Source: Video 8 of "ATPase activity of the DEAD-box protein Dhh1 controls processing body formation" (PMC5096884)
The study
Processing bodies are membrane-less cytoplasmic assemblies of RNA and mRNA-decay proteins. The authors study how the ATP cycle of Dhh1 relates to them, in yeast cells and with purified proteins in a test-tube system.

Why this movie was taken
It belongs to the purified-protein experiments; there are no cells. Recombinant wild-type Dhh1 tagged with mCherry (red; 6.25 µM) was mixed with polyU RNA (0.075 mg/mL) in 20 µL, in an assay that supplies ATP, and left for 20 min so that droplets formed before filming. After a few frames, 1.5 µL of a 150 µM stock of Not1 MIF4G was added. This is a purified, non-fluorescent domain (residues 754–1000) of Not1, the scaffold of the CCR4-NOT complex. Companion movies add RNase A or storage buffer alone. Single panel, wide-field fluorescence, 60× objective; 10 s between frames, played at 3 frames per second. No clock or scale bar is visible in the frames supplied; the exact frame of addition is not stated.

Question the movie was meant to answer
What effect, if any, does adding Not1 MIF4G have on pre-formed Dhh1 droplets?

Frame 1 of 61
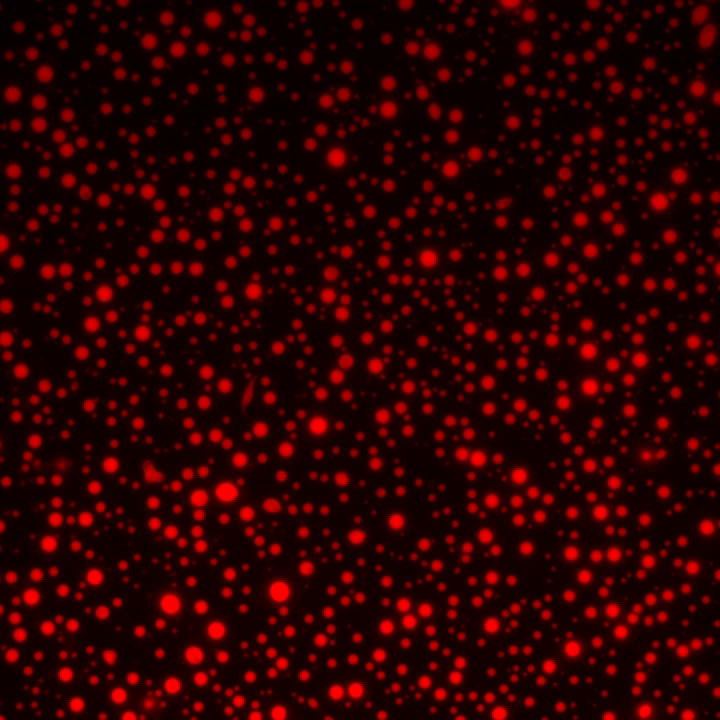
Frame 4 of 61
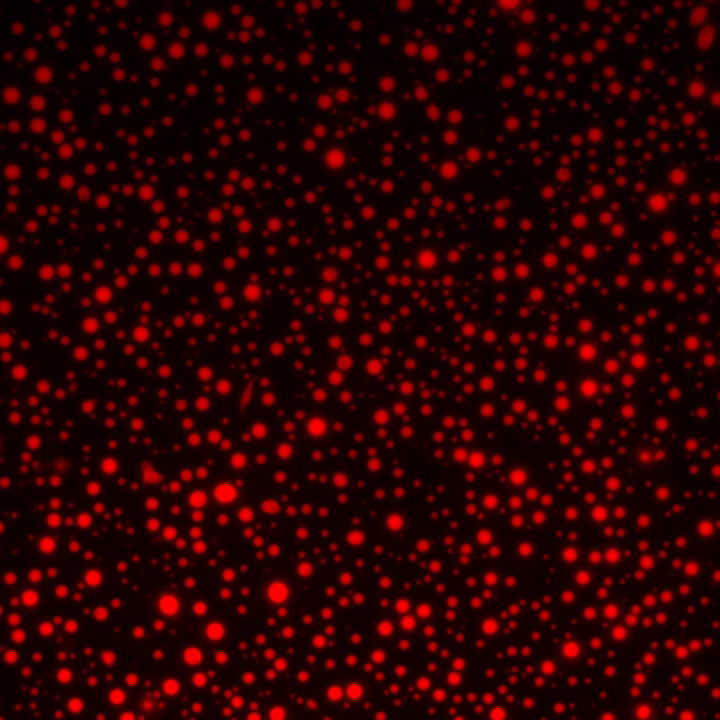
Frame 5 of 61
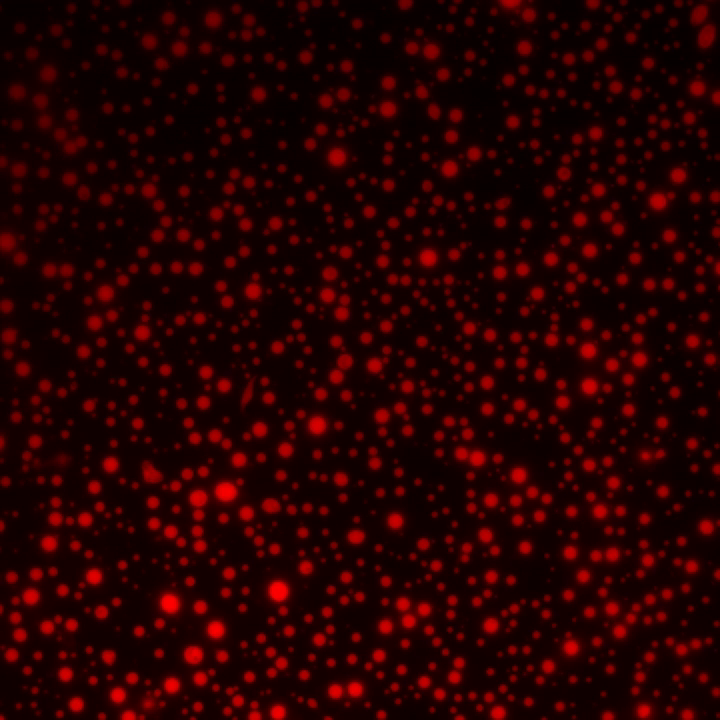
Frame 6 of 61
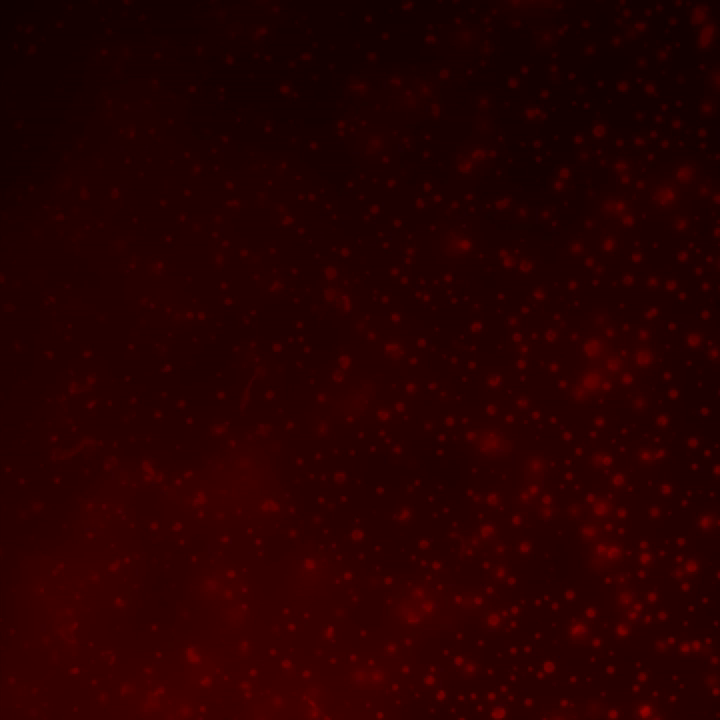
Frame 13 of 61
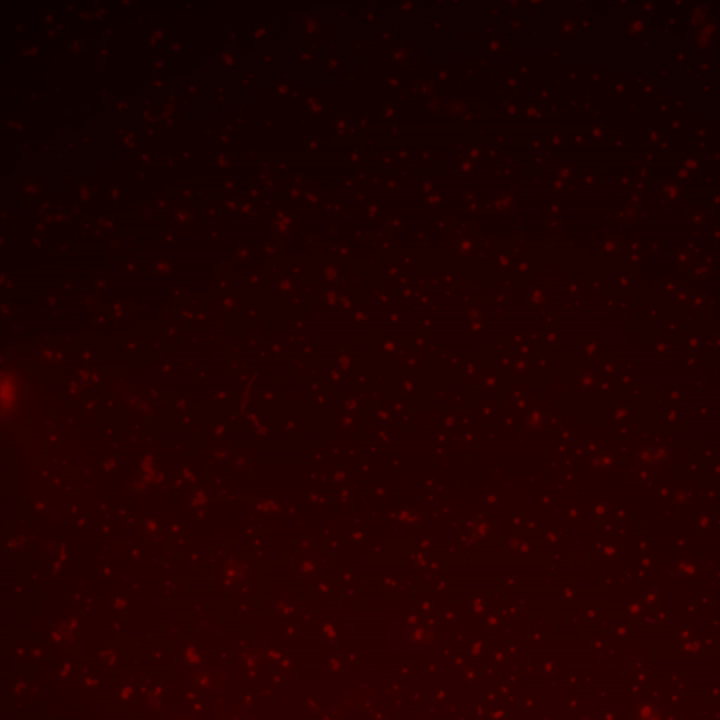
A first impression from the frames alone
Odd-shaped condensates may be solid cores coated in liquid Dhh1: the coat goes and a thin core stays. Frames: at frames 1-5 one body is a broad, tapered spindle. From frame 6 to frame 60 a thin strand of similar length and tilt remains at the same place. A lobed body and a deformed droplet nearby likewise become thin, angular clusters at their old sites, while round neighbours vanish or leave dots. Inference: two Dhh1 phases may have coexisted before addition, with a liquid, MIF4G-sensitive phase wetting a resistant scaffold (fibrous aggregate, bundled RNA or glass-bound protein). This goes beyond 'some material resists', because the non-round baseline shape would then predict what survives. A contaminating fibre coated with Dhh1 is the plain alternative.

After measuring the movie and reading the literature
Stray fibre emerges when its droplet coat dissolves
In wells of purified Dhh1 droplets, one spindle-shaped body loses its swollen middle and leaves a thin strand, and similar strands emerge with RNase or plain buffer (one clear case in each of three movies), so it is probably liquid on a fibre already present and not an effect of Not1 alone.

What the core and coat are made of, and whether either is solid or liquid, cannot be tested from these movies. What can be seen is shape. The spindle (1 of 1) is a bulged body before addition and an almost even strand of the same length and tilt afterwards. Its middle narrows from about 8.2 to 5.9 pixels by frame 7, and a dimmed, noisy copy of frame 1 still measures 8.2. The bulge was lost, not merely dimmed. Against this, the middle and lower part refit broader from frame 9, when the signal is very faint, so thinning is firm only for the upper half and the first frames.

The strand is not specific to Not1. In the RNase A movie, two elongated droplets already joined by a faint thread shrink to one curved strand; in the buffer movie a comet-shaped body thins to a curved strand while most droplets survive. That is one clear case in each of three movies with an addition. The no-addition movie showed none in 16 frames, but nothing dissolves there. A fibre present beforehand and wetted by liquid is the plain reading. It is inference: the strand's red signal falls late along with the background and could be adsorbed protein or autofluorescence. Its survival in RNase A argues against bare polyU.

The first reader predicted that odd shape before addition marks what survives. An automatic search, followed by sorting by eye, supports this for the shape of the residue: 4 of 4 truly odd bodies in the main movie and 3 of 3 in the RNase movie leave extended residue. It fails as a rule for the amount. Size-matched, 7 of 8 single non-round objects retain more signal than round ones in the main movie, but only 3 to 6 of 11 with RNase and 1 to 2 of 4 with buffer, and half of the main set looks round or mildly oval. Round neighbours do not simply vanish: about two-thirds or more keep a detectable peak. A hook-shaped strand that appears after addition shows that some residue may settle or form later.

The paper reports dissolution only; Figure 6C shows unremarked angular clusters after Not1 and no coated strand. The nearest work found irregular, dilution-resistant Dhh1 condensates with structured RNA but none arrested with polyU; condensates wetting filaments are known. This is a small new example of a known kind and a caution: residue counted after dissolution can include fibres that were there first.

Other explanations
(a) One elongated droplet that only dims or shrinks evenly: about 8%. Against: length kept, width lost, dimming control. For: later broader fits. (b) Resistant second Dhh1 phase coated by liquid Dhh1 (first reader): about 12%, a special case of the coated-fibre reading. For: red signal on it; a gel-like Dhh1 state is known. Against: 0% arrested droplets with polyU in that paper; nothing shows that the core is Dhh1. (c) Bundled polyU core: about 5%. Against: the Video 6 strand is still there at frame 60 in RNase A; protected RNA is not excluded. (d) Focus change or compression: about 5%. Frames 5-6 are disturbed, but the strand stays to frame 60 and thinning is gradual in Videos 6 and 7. (e) For the ragged bodies, debris or MIF4G-made clumps that formed or settled after addition: about 25%. For: the late hook strand and clusters at round-droplet sites. Against: residue follows the outline of the odd bodies.

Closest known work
Nearest: PMC9156751 (opened in passages): same Dhh1-mCherry/ATP/RNA system; with structured RNA, condensates become irregular and do not dissolve on dilution; Not1 turnover reduces arrest. Same: irregular shape goes with resistance. Differs: 0% arrested with polyU, no coated strand in the passages read. PMC13308056 (opened in passages): condensates form droplets and films on microtubule bundles; same wetting, but a known added fibre and no dissolution. PMC10533390 (opened in passages): hnRNPA1 fibrils form at condensate surfaces. PMC6366900 (opened in passages): Not1 dissolves Pat1-Dhh1 droplets; no fibres in the passages found. PMC4490368 (abstract only): liquid layer on a fibre. Left as new: only the example itself, a strand exposed by dissolution in this polyU assay, in three movies.

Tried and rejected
Not run, impossible from the movies: bleaching recovery, RNA label, autofluorescence, droplet-free wells, filtered protein. Came out against: size-matched shape test in Video 6 (3-6 of 11) and Video 7 (1-2 of 4); all non-round objects, mostly merged, retain less than matched round ones there (19-26 of 126; 4-5 of 27 above median). The unmatched Video 6 excess (0.043 versus 0.031, p=0.008) did not survive size matching. Dimming as cause of thinning: rejected for the spindle only; the same control gave 14.5 +/- 1.9 and 16.4 px for Videos 6 and 7, a poor width estimate there though not narrower. A Not1-specific effect: rejected by RNase and buffer. Ellipse percentiles in a check (spindle 87, Y 90, deformed 82 for signal at frame 29) used hand-picked bodies and unequal masks; superseded by a check.

